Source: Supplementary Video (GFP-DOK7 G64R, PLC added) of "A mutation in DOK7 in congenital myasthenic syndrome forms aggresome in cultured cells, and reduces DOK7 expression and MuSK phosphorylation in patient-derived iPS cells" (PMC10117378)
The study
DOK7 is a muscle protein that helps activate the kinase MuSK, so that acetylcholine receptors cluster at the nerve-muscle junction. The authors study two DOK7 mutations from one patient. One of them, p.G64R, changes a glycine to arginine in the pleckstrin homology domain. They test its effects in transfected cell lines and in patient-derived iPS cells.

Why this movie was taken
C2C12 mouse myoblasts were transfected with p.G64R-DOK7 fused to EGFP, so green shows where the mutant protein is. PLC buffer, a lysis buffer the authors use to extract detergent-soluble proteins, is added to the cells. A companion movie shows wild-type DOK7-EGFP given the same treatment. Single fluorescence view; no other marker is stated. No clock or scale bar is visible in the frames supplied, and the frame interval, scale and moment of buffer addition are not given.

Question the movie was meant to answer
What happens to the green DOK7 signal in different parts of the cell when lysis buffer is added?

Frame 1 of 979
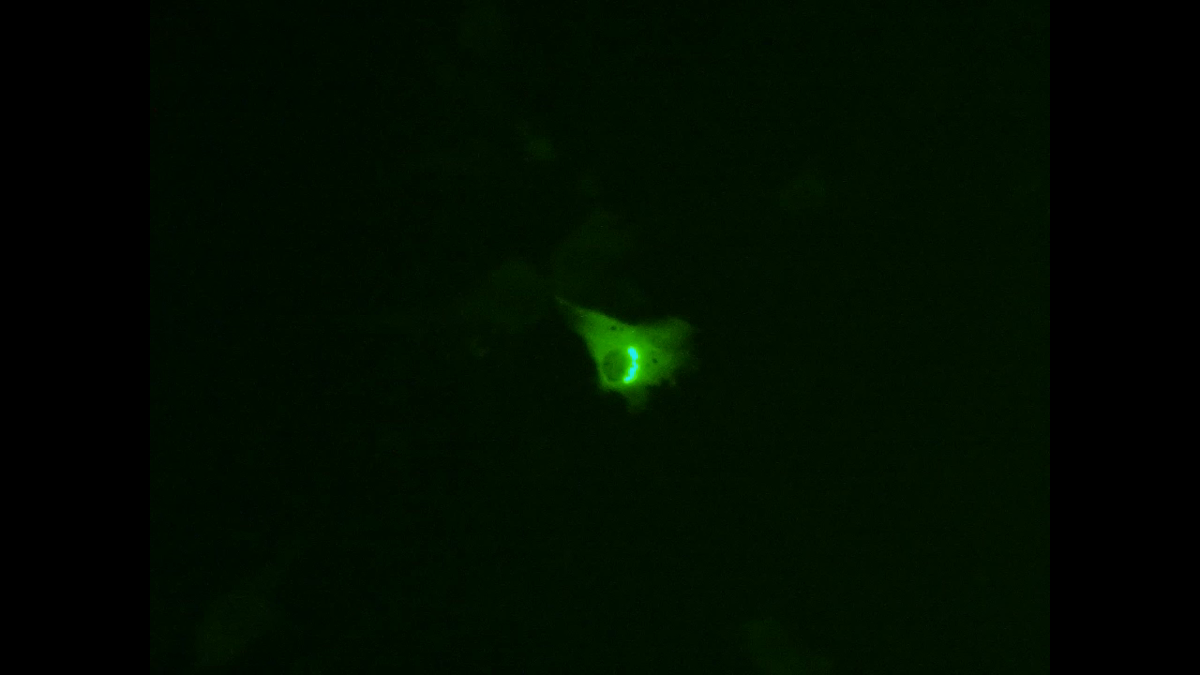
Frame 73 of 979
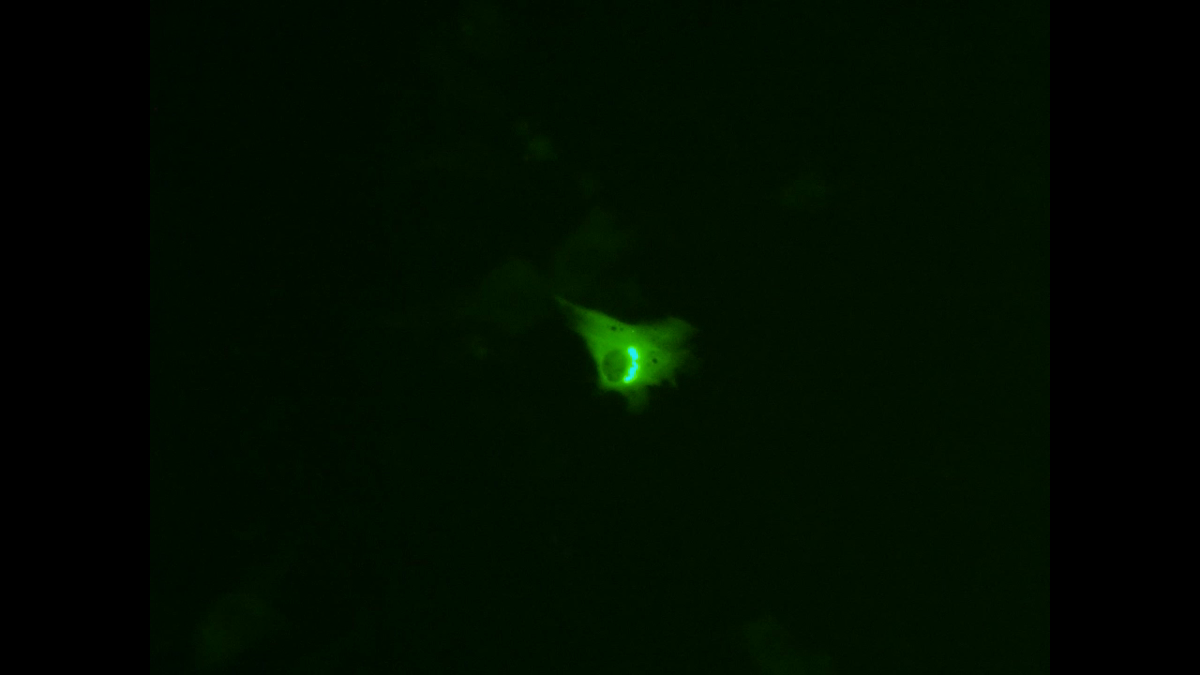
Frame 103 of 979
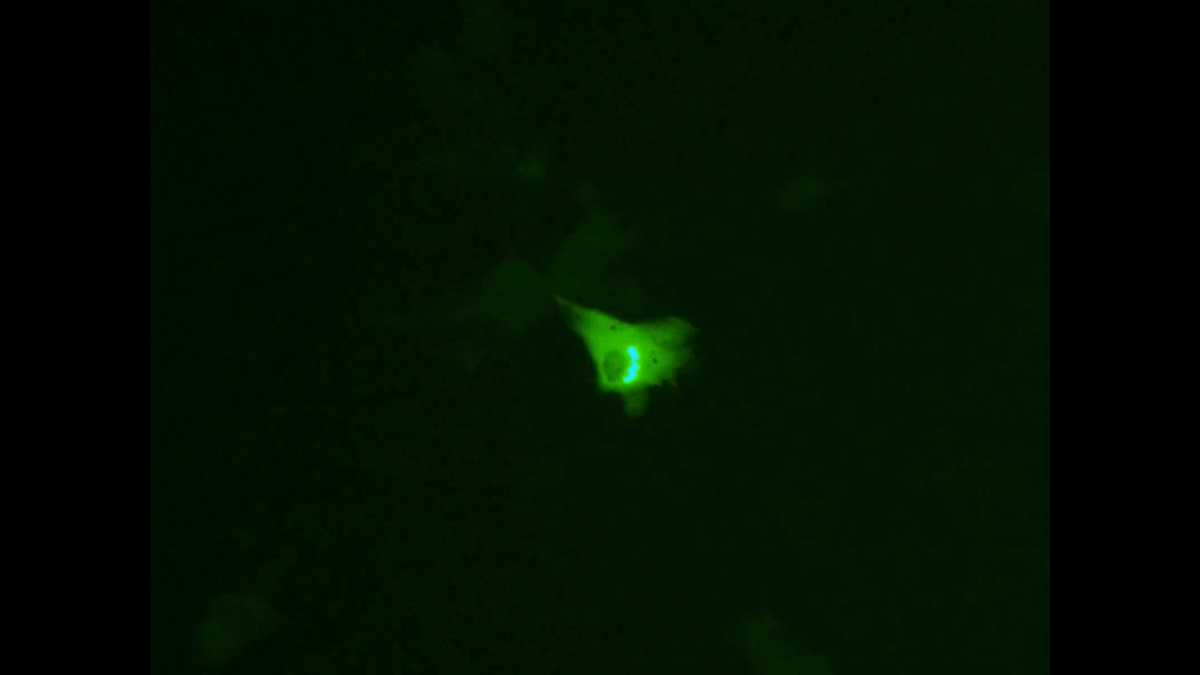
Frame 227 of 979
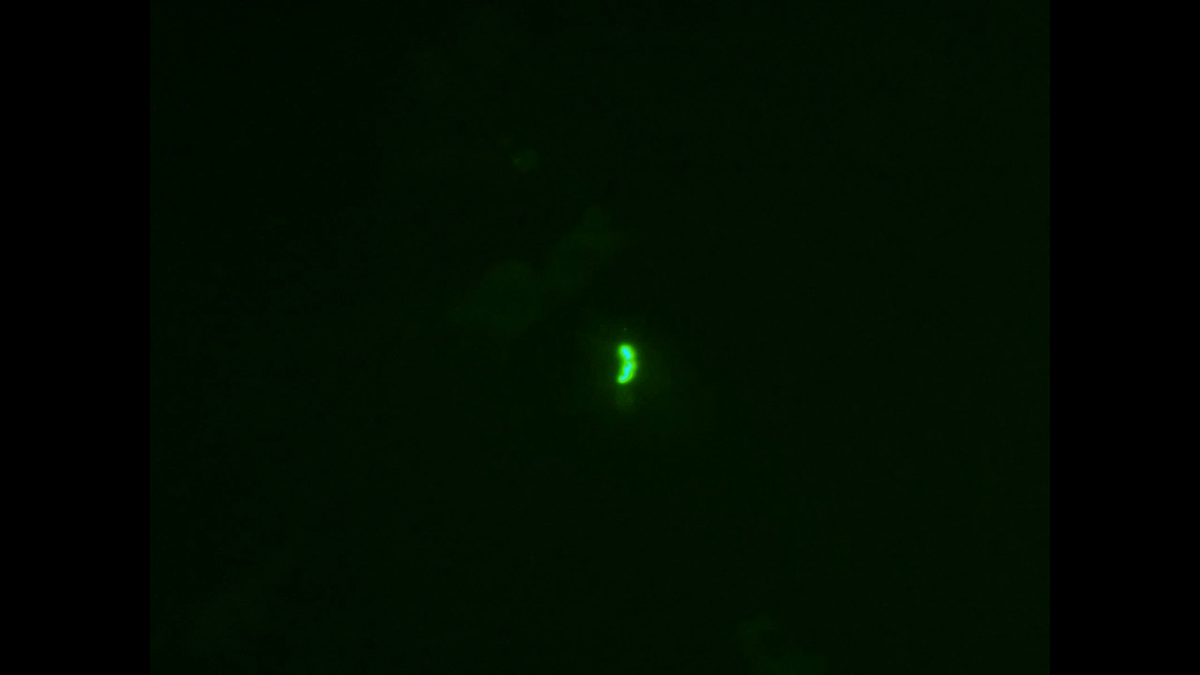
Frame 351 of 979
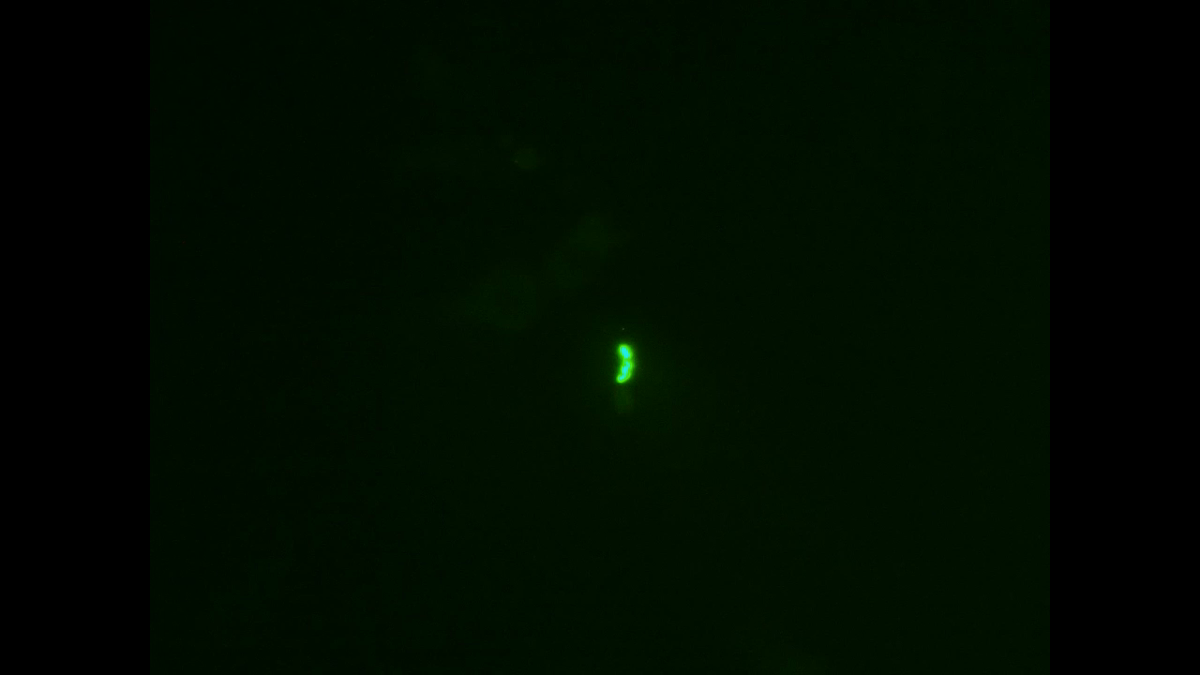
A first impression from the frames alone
The resistant structures shift together toward the nuclear side, and part of the shift follows most of the cytosol loss. Seen: crescent, spot and lobe all move the same way and roughly keep their spacing, while neighbouring cells stay put. By eye, the crescent is still moving between frames 140 and 224, when most cytoplasmic signal has already gone, and then it stops. Inference: whole-sample drift cannot explain this, and a simple push from escaping cytosol fits poorly with the late part. A connected remnant, such as an intermediate-filament cage or nuclear matrix, may relax, contract or settle after its membrane support is lost. Medium flow is a rival explanation.

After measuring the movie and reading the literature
Insoluble protein clump creeps nucleus-ward after cell lysis
In the one cell that could be measured, the clump of mutant DOK7 that resisted detergent slid about 8 pixels toward the nucleus, first quickly while dissolved protein streamed the same way and then slowly after that stream had turned; the cause is untested.

What could not be tested comes first. This is one cell (1 of 1) with one resistant crescent. The wild-type movie has none, so there is no repeat. No tracer shows the liquid flow, and nothing marks filaments or nucleus. The cause is therefore untested.

What is seen: as detergent drains soluble mutant DOK7 from a myoblast, the bright crescent that stays behind slides toward the nuclear side by 7.85 px, against a baseline scatter of 0.03 px. It does not stop near frame 227, when it is 77% complete; it continues to about 391 and then rebounds by about 1 px. It also turns by several degrees.

The first reader's joint shift holds only in part. The tiny spot shares the trend but moves further overall, and its small fluctuations do not match the crescent's. The lobe is a cell process that changes outline as it empties; it starts earlier and does not rebound. 'Neighbours stay put' cannot be shown, because they are too faint. Drift is nevertheless unlikely: the same cell's far nuclear rim moves less than the crescent, and one debris particle does not follow the late trend.

Part of the motion does follow cytosol loss: 38-75% of it comes after local signal has fallen by 90%, depending on the region.

Flow is a strong rival. Debris is displaced near frame 111, and escaping protein then streams left, the direction of the slide, until about 187. A further test went against my first reading: the slide is not one smooth exponential. Its speed falls from about 7.7 to 2.6 px per 100 frames just as the plume fades. The fast phase may thus be flow. Yet about 2.7 px of leftward creep follows, over some 190 frames, with the visible plume pointing to the lower right. Slackening of a resistant scaffold explains that late part best, at about 0.4; flow alone, including slow slip that it started, is about equally likely.

The paper says only that aggregates resist the buffer; no figure opened plots position. The nearest paper opened filmed Triton lysis and reports nuclei staying in place. Others describe vimentin-caged or cohesive aggresomes. What is left as new is one tracked displacement, a modest detail. Repeating with buffer from the opposite side and beads as flow tracers would decide it.

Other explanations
1. Liquid flow or buffer-addition drag, alone (about 0.4). FOR: debris is displaced by tens of px between frames 91 and 111; the plume runs left from about 115 to 187, the same direction as the shift, and the fast phase ends as it fades. This partly meets the first reader's refuting condition. AGAINST: 34-36% of the shift comes after the plume has turned, without recoil until 391. Slow slip begun by flow, or unseen flow at the height of the crescent, remains possible; the plume is only a proxy.
2. Nuclear flattening or shrinking drawing the crescent in (about 0.1). Nucleus unlabelled, rim lost after about 170; a check reports nuclei unchanged under 0.1% Triton.
3. Whole-sample drift (about 0.03). Same-cell rim moves 1-3 px against 3.5 px, and debris does not follow the late trend, but debris wanders by about 2-3 px and neighbours are unusable.
4. Loss of uneven cytosol glare (about 0.03 for the main shift). Could bias the first 1 px; both edges and the core move 7-9 px.
5. Tilt or height change (about 0.04). No z data; the narrowing and rotation are compatible with it.
6. Compression: block-coded frames (145, 501) give brief jumps, not a 280-frame trend.

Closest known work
Nearest: PMC10120145 (opened), time-lapse Triton lysis of adherent cells. Same: cytoplasm lost, resistant structure left. Differs: nuclei reported at their original position; no aggregate tracked.
PMC4504077 (opened): detergent-insoluble, vimentin-caged Tks4 aggresomes; fixed cells.
PMC1090566 (opened): cohesive, partly Triton-insoluble EB1-fragment aggresomes; filmed in living cells, not during extraction.
Left as new: only a tracked displacement of one aggresome during lysis. Seven searches listed no such report; most listed papers were not opened, and older cytoskeleton-extraction work may be missed.

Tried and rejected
My earlier claim of one smooth exponential with no kink: withdrawn after binned speeds and epoch fits. Rigid joint motion of crescent, spot and lobe: not supported. Neighbour registration: dim, lysing and crossed by the plume, false shifts such as +7.5 px at 145. Neighbour nuclear centres after 151: scatter of several px or more. Right-hand vacuole: unreliable after about 113. Wild-type nucleus and perinuclear bright spot as control: nucleus within about 3 px vertically and horizontally to frame 551 except for one 4 px outlier in y at 501; bright spot drifts a few px while dissolving, so confounded. A check's numeric step failed and was redone in checks.

